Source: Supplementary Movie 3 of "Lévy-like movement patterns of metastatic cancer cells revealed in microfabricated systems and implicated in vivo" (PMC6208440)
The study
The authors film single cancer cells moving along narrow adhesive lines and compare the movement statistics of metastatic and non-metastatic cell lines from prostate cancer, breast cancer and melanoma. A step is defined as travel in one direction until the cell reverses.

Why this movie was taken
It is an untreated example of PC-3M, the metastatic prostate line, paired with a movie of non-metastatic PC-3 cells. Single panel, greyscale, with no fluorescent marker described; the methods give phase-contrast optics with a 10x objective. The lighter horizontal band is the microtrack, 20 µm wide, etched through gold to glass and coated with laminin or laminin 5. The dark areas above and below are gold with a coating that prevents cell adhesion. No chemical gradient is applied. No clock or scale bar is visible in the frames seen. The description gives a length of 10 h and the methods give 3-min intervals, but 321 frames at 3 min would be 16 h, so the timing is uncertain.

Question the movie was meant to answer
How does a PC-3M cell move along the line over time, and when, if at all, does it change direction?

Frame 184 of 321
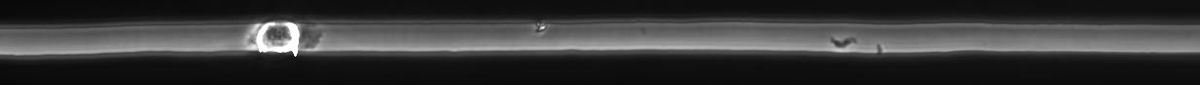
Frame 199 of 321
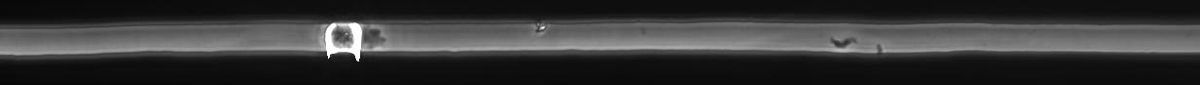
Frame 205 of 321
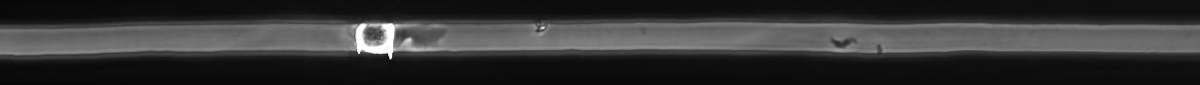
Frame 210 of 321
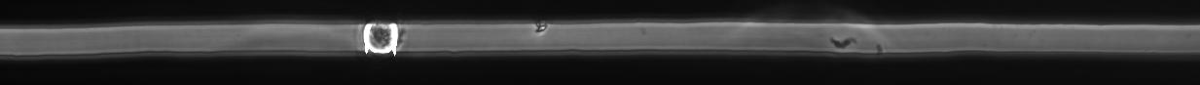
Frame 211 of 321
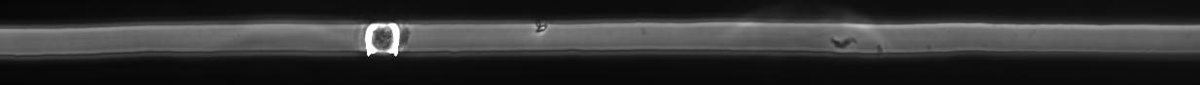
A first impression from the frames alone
The front collapses when the cell returns to the far edge of the ground it covered earlier, then the cell runs faster on new track. Seen in frames: at frames 207-210 the sheet collapses and the body backs up. The body's leading edge is then within a few µm of where the cell's far end lay in frame 1, and the collapsed sheet had reached tens of µm beyond it. From frames 184 to 205 the cell was retracing its own first run, at about 3 µm per frame. After frame 212 it averages about 7 µm per frame on track it had not visited in this movie. The notes do not mention this coincidence. Established knowledge: in other epithelial cells on lines, deposited matrix footprints bias motility, and cells can hesitate or turn at the edge of ground they have conditioned. Inference: the PC-3M cell may sense a boundary between conditioned and fresh laminin. The faster run beyond it would then mean its footprint slows it rather than helping it. Rivals are chance, a fixed local coating defect, a brief physical disturbance (track illumination also changes around frames 210-211) and unknown travel before frame 1.

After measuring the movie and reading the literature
Brief stall at starting point, probably coincidence
In one filmed metastatic prostate cancer cell the thin leading sheet folded back once near the place where filming began and the cell then ran faster, but the sheet had already extended about 30 µm past that place, front collapses also happened elsewhere, and the cell had been on the surface for 16 hours before filming, so this movie gives no good evidence that it sensed the edge of its own old path.

Seen: in one PC-3M cell, on its one return to where filming began, the broad front sheet folded at frames 206-210, the body slid back 12 px (about 9 µm), and the cell resumed at roughly twice its earlier speed. Untested: why. No second PC-3M movie, matrix stain, conditioned-track assay or pre-filming record exists to test edge sensing.

What can be measured does not support it. The sheet tip passed the frame-1 limit (about 400 px) at frames 201-202 and advanced faster, to 443 px, some 32 µm beyond, before collapsing; only a delayed response or sensing by the body would fit. Of three front collapses in the rightward run, one is at this place; the others are at frames 249-255, near debris, and about 283-287, before the reversal. The cell had been accelerating since about frame 165 and jumped to 15 px/frame at 240-248 with no boundary.

Fresh track does not consistently mean speed. Over x=230-380 the first pass was slower (1.4-1.9 px/frame) than the return (4.3-4.8); over x=900-1010 the first pass was faster (10.5-11.4 against 2.6-3.7), which favours the reader. That is one stretch each way.

The supplement weakens the premise: PC-3M cells spread and polarised for 16 h before imaging, so the frame-1 position is where filming began, not a known edge of conditioned ground.

Against my reading: the body stopped 11-23 px beyond its old edge, a coincidence of about 0.13-0.19 by chance at 25 px tolerance. A unique illumination drift over frames 195-211, reset in one step at 212, brackets the collapse, so a physical disturbance remains a serious rival. The Rac1-inhibited MDA-MB-231 cell is mixed: one turn near its earlier extreme, one steady crossing. In Supplementary Fig. 1, two PC-3M traces turn just past their starts and one may flatten there, while two cross with no obvious pause (by eye).

The paper appears to plot this cell as the purple trace; Supplementary Figs 3-5 pool speeds and persistence without reference to visited ground. Footprint-guided motion on 20 µm lines is known in other epithelial cells (PMC8257581), where the edge causes reversal and conditioned ground speeds cells.

My conclusion, for this cell only: most likely a spontaneous front collapse, near the frame-1 position by coincidence.

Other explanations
A. Response to a physical disturbance (about 18%). Seen: unique illumination or focus drift over frames 195-211 with one-step reset at 212, bracketing the collapse and ending as the fast run begins. Against: 2 of 3 collapses have no such event; mineral oil overlay makes evaporation unlikely. Effect on the cell untested; may be only optical.
B. Edge-of-footprint sensing (about 8%). For: body position; slower revisit at x=900-1010; Rac1-inhibited cell turning once near its old extreme; two traces turning just past their starts; footprints demonstrated in MDCK and Caco2, milder in RPE1. Against: 32 µm overshoot, 16 h pre-incubation, faster return at x=230-380, steady crossing by the Rac1-inhibited cell. The known effect predicts turning back inward and greater speed on conditioned lines, not faster escape; its overshoot before reversal is compatible with a delay.
C. Fixed local coating defect (about 6%). No mark is visible, and the tip re-crossed the same place without a stall at 212-216. The cell sat here in frame 1; not excluded.
D. Acquisition gap or changed interval (about 3%). The body moves only 3 px from 211 to 212, and the time course fits the plotted 960-min trace.

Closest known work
Nearest, opened by passages: PMC8257581. MDCK, Caco2 and RPE1 cells on 20 µm fibronectin lines leave long-lived footprints containing fibronectin and laminin; cells run persistently within visited ground and reverse after overshooting its edge; cells are faster and more persistent on conditioned lines. Same: line geometry, edge of visited ground, overshoot. Different: no lasting reversal here, faster travel beyond, laminin 5, n=1, conditioning before filming unknown. Left as new: only an untested suggestion that PC-3M might behave oppositely, on one event.
Abstracts only, not opened: PMC3341393, cell-deposited laminin-332 matrix suppresses keratinocyte migration, the direction the 'footprint slows it' idea needs but not an edge effect; PMC10272187, feedback on branched actin controls protrusion lifetime and persistence, context for spontaneous collapse.

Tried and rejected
Lateral stage drift or jump as the cause of the backing up: under 1 px against 12 px. Duplicate frames: smallest mean frame difference 0.85, none found. Automatic sheet length over the whole movie ran away under uneven illumination, including frames 204-211, so the tip was re-measured against frame 180 for frames 197-216 and checked by eye. First-visit versus revisit speed gave opposite answers on two stretches, so no consistent effect. The tracker failed at the start of the PC-3 and Rac1-inhibited movies; only later stretches and kymographs were used. Chance estimate assumes stalls fall uniformly along the run, which is untested.

